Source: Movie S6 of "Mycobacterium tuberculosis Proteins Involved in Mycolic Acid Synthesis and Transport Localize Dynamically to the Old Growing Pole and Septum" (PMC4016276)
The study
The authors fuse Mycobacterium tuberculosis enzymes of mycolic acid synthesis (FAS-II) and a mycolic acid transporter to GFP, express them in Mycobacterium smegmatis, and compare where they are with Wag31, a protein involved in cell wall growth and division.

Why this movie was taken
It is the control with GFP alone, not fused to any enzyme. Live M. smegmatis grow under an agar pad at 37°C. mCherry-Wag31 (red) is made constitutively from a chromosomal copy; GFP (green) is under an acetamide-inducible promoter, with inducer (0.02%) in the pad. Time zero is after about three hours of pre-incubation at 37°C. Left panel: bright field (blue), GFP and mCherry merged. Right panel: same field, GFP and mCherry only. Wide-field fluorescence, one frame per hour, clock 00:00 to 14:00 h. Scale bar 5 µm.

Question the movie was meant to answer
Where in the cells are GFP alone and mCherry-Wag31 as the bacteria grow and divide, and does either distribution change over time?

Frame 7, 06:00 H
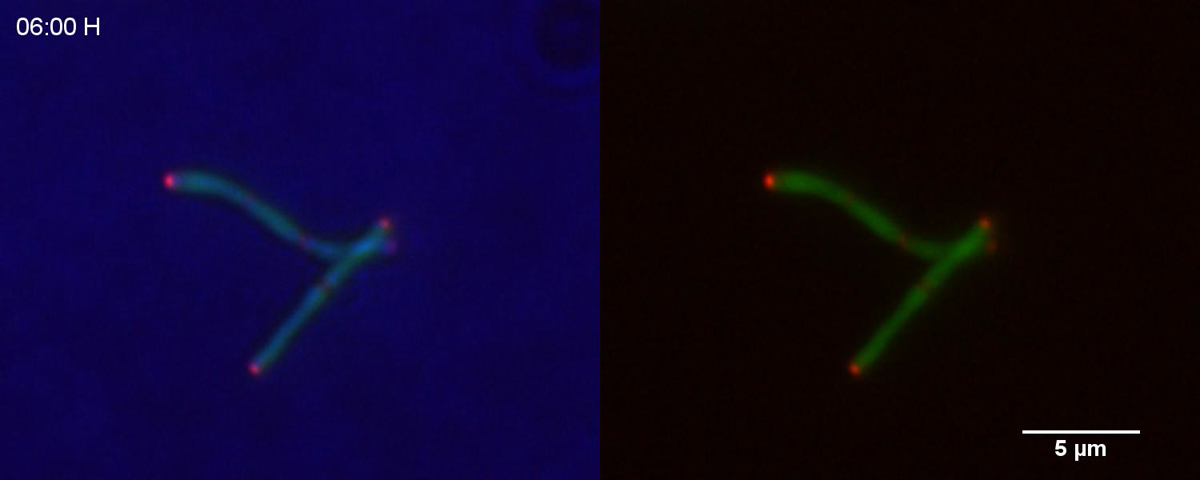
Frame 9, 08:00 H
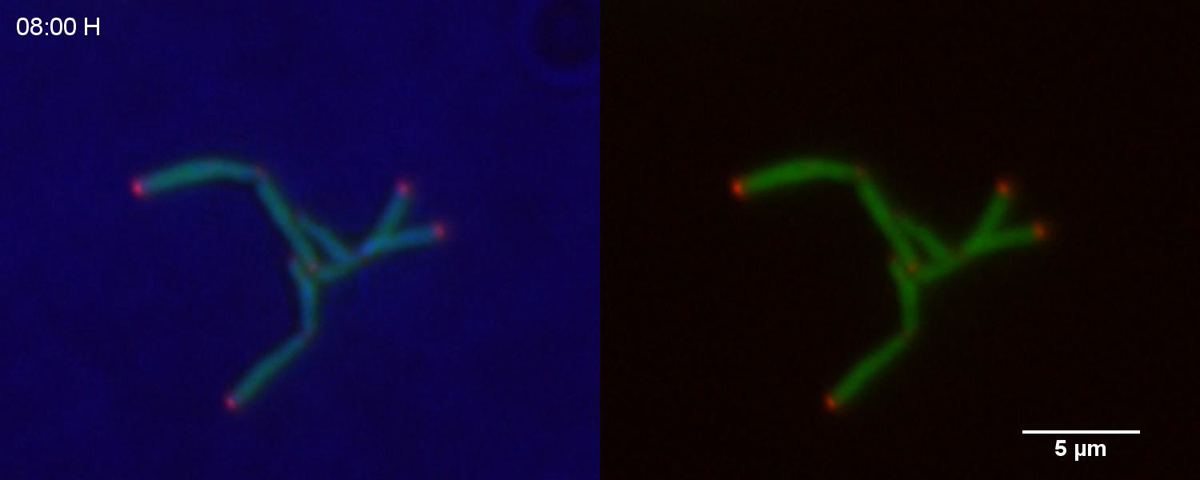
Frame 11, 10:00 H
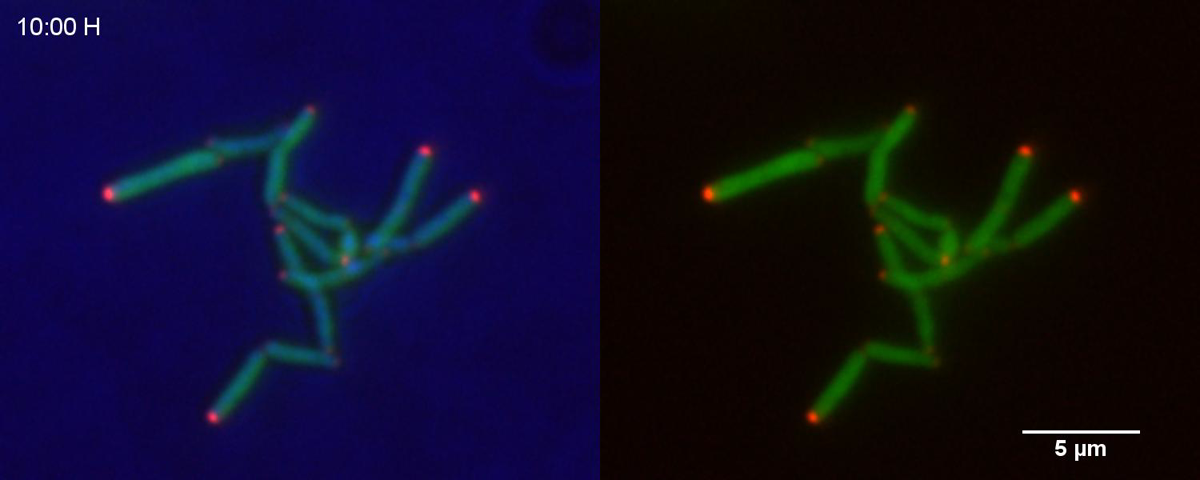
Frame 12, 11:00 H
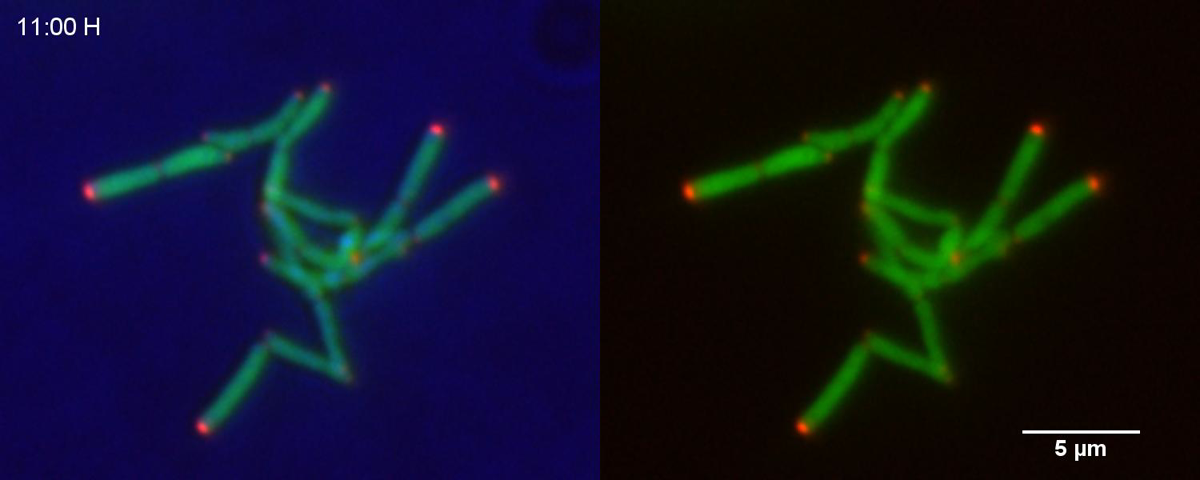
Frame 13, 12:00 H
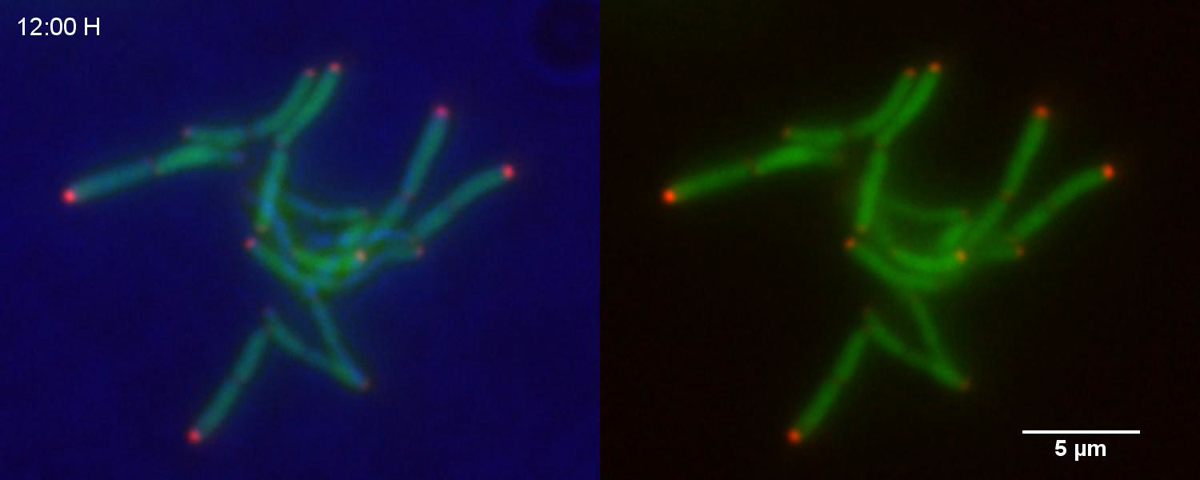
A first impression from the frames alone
Two sister poles from one septum start growing out at different times, and the later one may be released only when a new septum isolates it from the old pole. Seen: the two poles come from the same division and are the same age. At 09:00-10:00 only the inner neighbour's pole projects, with clear mCherry-Wag31; its sister pole stays fainter and abuts its flank. By 11:00 both project side by side. The leading pole belongs to a cell with two recent poles. The lagging pole began in the cell that also held the bright founder pole, and that cell notched at 09:00 and parted by 10:00. Established: new poles mature slowly, and Wag31 can move from old to new poles. Inference: an old pole sharing the cytoplasm may outcompete a young pole for Wag31 or growth precursors, and septation may end that competition. Pole age alone would not predict this difference. It is one pair, and sliding or focus could mimic delayed outgrowth.

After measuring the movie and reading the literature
Twin new cell ends can emerge unequally
When a mycobacterium divides, the two new ends made at the same wall can gather growth protein and stick out at different times, but these movies do not show that the slower one is held back until it is cut off from the old end.

Mycobacteria lengthen at their ends, so each division makes two sister ends that must become growth sites. The first reader saw one emerge before its sister and proposed that the late one was released when a new septum cut it off from the bright founder pole. That cause cannot be tested here: there is no wall label, bleaching or native-level Wag31.

The inequality is real in this pair. The inner neighbour's pole has twice its sister's Wag31 at 09:00 and 3.5 times at 10:00 (44 against 23; 77 against 22); the sister reaches 74 at 11:00. The tip lead of about 1.2 µm is gained by 10:00 and then stays constant, without drift.

Timing fits release only loosely. By 09:00 GFP steps from about 100 to 60 across the new septum and its Wag31 is split, so the cut-off probably came by 09:00, yet the late pole's Wag31 is still flat at 10:00. The wall between that septum and the late pole had lengthened by roughly 0.5 µm or more from 08:00 to 09:00, a rough measure from hourly frames.

Across the six sister pairs I could order in four movies, the inner neighbour leads in four (main left and right, two in S9), one is near-equal (S8) and one is reversed (S12). That is within chance. Even at main right the founder-side pole is slightly brighter at first (42 against 36). For the septation timing, three of five testable pairs are compatible (main left, S9 top, S12) and two are not: at main right the founder-side pole is bright before a new septal focus is seen, and in S8 the sisters' Wag31 is matched with no clear new septal focus. The lower S9 pair is too short to judge. In S12 the projecting tip is no brighter than its sister and its wall length rises gradually, so its sudden appearance is mostly sliding.

The source paper reports only Wag31 at old poles and septa for this movie, and the figures I opened do not compare sister poles. Hannebelle and colleagues (PMC6978421) measured a variable new-pole lag of 2.9 ± 0.8 h, slow Wag31 gain and take-off independent of division, before the next division in over 80% of cells. Septation is therefore not a general trigger.

I conclude this is most likely ordinary variable take-off, exaggerated by sliding. What might be new is a bias by partner pole, which four of six pairs cannot establish.

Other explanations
(a) Older pole sharing the cell delays the young pole until septation (about 12%). For, timing compatible in 3 of 5 testable pairs: main left (A' rises after separation); S9 top (septal Wag31 from frame 21; dim founder-side stub, 10 then 24, only at frames 37-41, stub ownership uncertain); S12 (septum at frame 7, projection at frame 8). Against, 2 of 5: main right, where the founder-side pole is already as bright as its sister (42 against 36) at 11:00, before a next-septum focus is seen at 12:00; S8, where the sisters' Wag31 is matched (16/15, 16/12, 19/17 at frames 47, 50, 53) with no clear septal Wag31 in the founder-side cell. S9 bottom is untestable: the founder-side pole stays at 9 or less while the sister climbs to 111, but the film after separation is too short and another pole overlaps by frame 61. Also against: S12 reversal, and PMC6978421.
(b) Inherited daughter asymmetry without a septation trigger (about 12%): fits the 4 of 6 bias, not separable from chance.
(c) Sliding or occlusion alone (about 5%): fits S12 and the constant gap after 10:00; does not explain B's 2-3.5-fold brighter Wag31. PMC6978421 shows contact does not cause the lag.
(d) Drift, focus or display scaling (about 1%): no drift; foci compared within one frame.

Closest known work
Nearest: PMC6978421 (Hannebelle 2020; opened, passages). Same: M. smegmatis new poles lag variably, gain Wag31 (partly from the old pole) and take off independently of division; sibling curves shown. Left as new: only a possible bias by whether the partner pole is long established, which I did not find in the passages read.
PMC9678360 (opened, passages): LamA/PgfA make old and new poles grow unequally; no sister timing in those passages.
PMC12338722 (opened, passages): TapA times cell separation and new-pole growth at the pole's own septum, not a later one.
Not opened, search abstracts only: PMC5596344, PMC3438161, PMC3297577.

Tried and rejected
Drift (none). Ridge-path lengths detour where cells touch, so both values are given. Main lower founder: two foci at 10:00-11:00, one leading tip from 12:00, owner unclear. S7 and S10 unassignable. I withdrew my earlier use of S9 bottom as evidence against release: the time left after separation is shorter than the 1-2 h delay in the main pair. I added a main-right value that goes against the inner-leads pattern (36 against 42 at 11:00). Peaks are measured but ownership of tips is by eye. Strains differ (fusions in S8, S9, S12; S9 cells swollen), and mCherry-Wag31 is an extra copy throughout.

